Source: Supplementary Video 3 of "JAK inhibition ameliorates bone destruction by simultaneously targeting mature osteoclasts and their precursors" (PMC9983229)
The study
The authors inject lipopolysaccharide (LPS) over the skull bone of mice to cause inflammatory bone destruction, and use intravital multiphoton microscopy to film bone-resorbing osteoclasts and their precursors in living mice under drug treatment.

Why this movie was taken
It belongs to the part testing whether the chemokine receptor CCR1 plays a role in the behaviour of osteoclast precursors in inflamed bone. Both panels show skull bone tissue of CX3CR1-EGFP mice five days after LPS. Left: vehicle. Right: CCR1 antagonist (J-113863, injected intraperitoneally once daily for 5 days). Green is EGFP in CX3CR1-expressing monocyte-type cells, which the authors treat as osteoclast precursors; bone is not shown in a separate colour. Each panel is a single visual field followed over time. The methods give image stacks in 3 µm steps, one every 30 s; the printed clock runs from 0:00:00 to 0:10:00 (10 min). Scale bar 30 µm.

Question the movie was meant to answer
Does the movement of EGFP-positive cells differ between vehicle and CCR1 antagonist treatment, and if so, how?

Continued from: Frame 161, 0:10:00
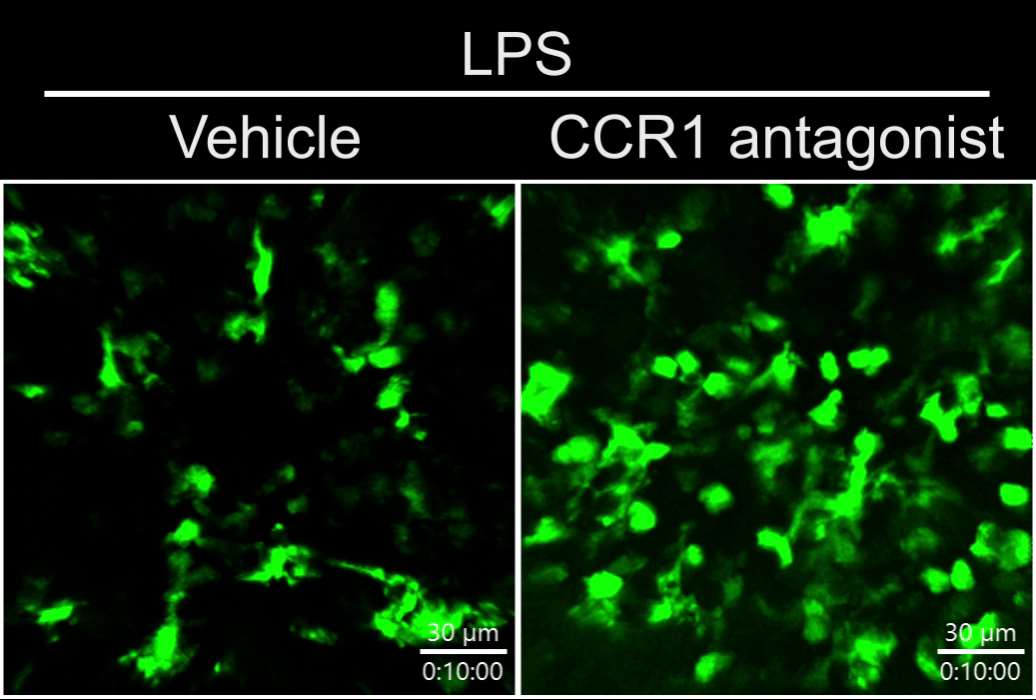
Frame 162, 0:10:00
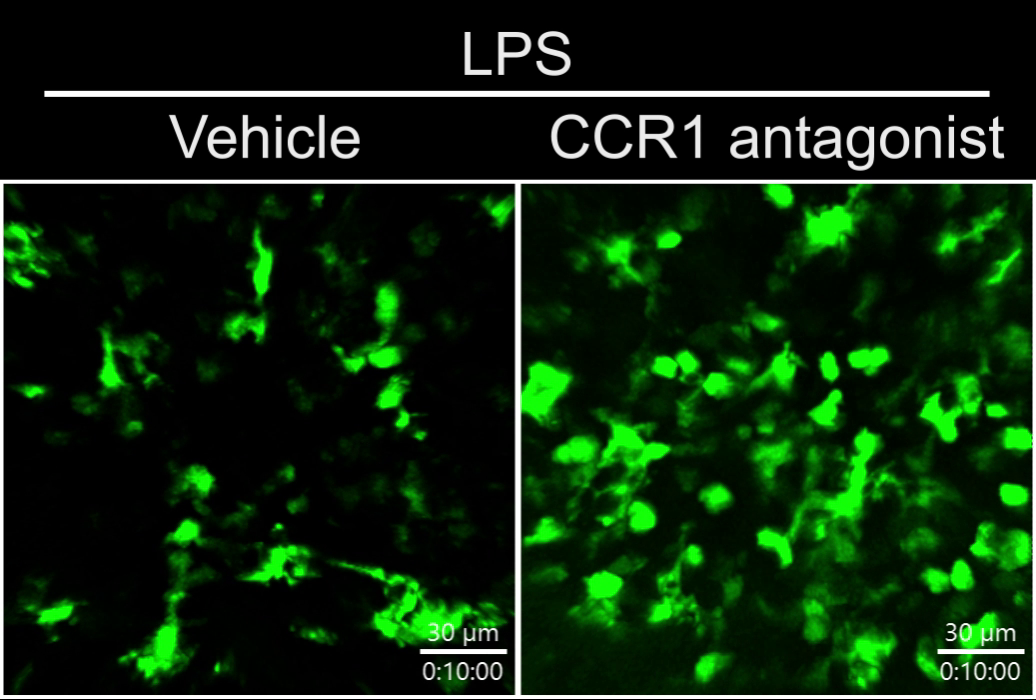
The precursors show no change here: every cell in both conditions keeps the same outline, position and brightness, and the printed clock stays at 0:10:00. This is the last time point held on screen, so the stillness says nothing about the cells or the drug, and the Y-shaped outline and the arched process gain no support as fusion or lasting adhesion from appearing unchanged.

Over the ten minutes as a whole, CX3CR1-expressing cells under the CCR1 antagonist kept extending and retracting, and a few compact cells crawled 10–26 µm, while most vehicle bodies stayed near their places and reshaped their processes; the upper vehicle cell, which moved about 16 µm, is the exception. Motility therefore persists in antagonist-treated tissue, although the movie does not show how completely CCR1 was blocked. Whether blocking it frees cells to move, perhaps by removing a retention signal, is a guess: one field per condition, with different cell density and shapes, cannot separate a drug effect from a different mix of monocyte-like and macrophage-like cells.

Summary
LPS-inflamed skull tissue holds CX3CR1-expressing monocyte-lineage cells that can supply osteoclasts. Chemokine receptors such as CCR1 are known from other work to polarise actin for crawling. The vehicle field holds mainly branched or irregular cells; the antagonist field has about twice as many bright cells, many of them compact (0:00:00).

In vehicle, most bodies stayed anchored while processes extended and withdrew. The upper branched cell is the exception: it became a V (0:03:00), a forked form (0:06:00) and a spindle (0:10:00), and drifted steadily sideways, ending about 16 µm from its start.

Under the antagonist, large branched cells and a touching pair stayed put, but several compact cells truly travelled. One crawled about 26 µm in seven minutes, passing through spindle, necked and three-lobed forms before stopping at 0:07:00. A rod-shaped cell left the edge of the view after 0:06:00 and probably reached a cluster more than 20 µm away by 0:09:00. Two cells low in the field and the cap that left a bent rod moved roughly 10 µm each. A compact cell kept contact with the large branched cell's process through the later minutes, and a Y-shaped outline formed at 0:10:00. Fusion was never shown. Probably both fields combine actin-driven protrusion with myosin-driven retraction.

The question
The movie answers this partly. EGFP-positive cells keep moving under the CCR1 antagonist, and more of them make long moves than in vehicle, so the likely answer is greater movement with the antagonist. Confidence is low to moderate. In simple automated tracks, typical two-minute displacement is only 1–1.5 µm in both fields and does not differ clearly; the difference lies in a few far-travelling compact cells, and the denser field offers more chances to see them.

The study's companion movie supports the direction. In uninflamed bone the cells are compact and more mobile, whereas a second LPS vehicle field again shows branched, largely anchored cells. LPS may thus hold precursors in place, and the CCR1-antagonist field looks partly like the uninflamed state. Elsewhere, active vitamin D raised osteoclast-precursor motility in marrow, read as fewer cells settling there (PMC6443987), so greater movement could mean less retention at bone; that is a guess here. CCR1 block reduces human monocyte chemotaxis toward arthritic joint fluid (PMC3128605), so directed recruitment and local wandering may respond differently. One field per condition cannot establish a drug effect, its mechanism or its consequence for bone.

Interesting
First, mobility seems to follow cell shape: large branched cells mostly stay while some compact cells move. These may be resident macrophages and recruited monocytes, so the drug could change apparent motility by changing the mix. I am moderately sure of the pattern, less of the identities. Ly6C and F4/80 labelling with tracking by cell type would test this.

Second, compact cells gather at one spot under the antagonist, from two at 0:00:00 to about four at 0:08:00. One clearly crawled in, and one of the first two closed about 5 µm on its partner; the latest arrival appeared in place and may have risen into focus. A local attractant or vessel exit could explain the gathering, with low confidence. Three-dimensional tracking with vessel and bone labels would help.

Third, the compact cell keeps its link to the large branched cell's arched process from about 0:05:00 to 0:10:00. This could mean adhesion or signalling before fusion, or simple overlap. I am moderately sure the association persists, not that membranes touch. Two-colour chimeras with membrane reporters, followed for hours, could distinguish contact from fusion.

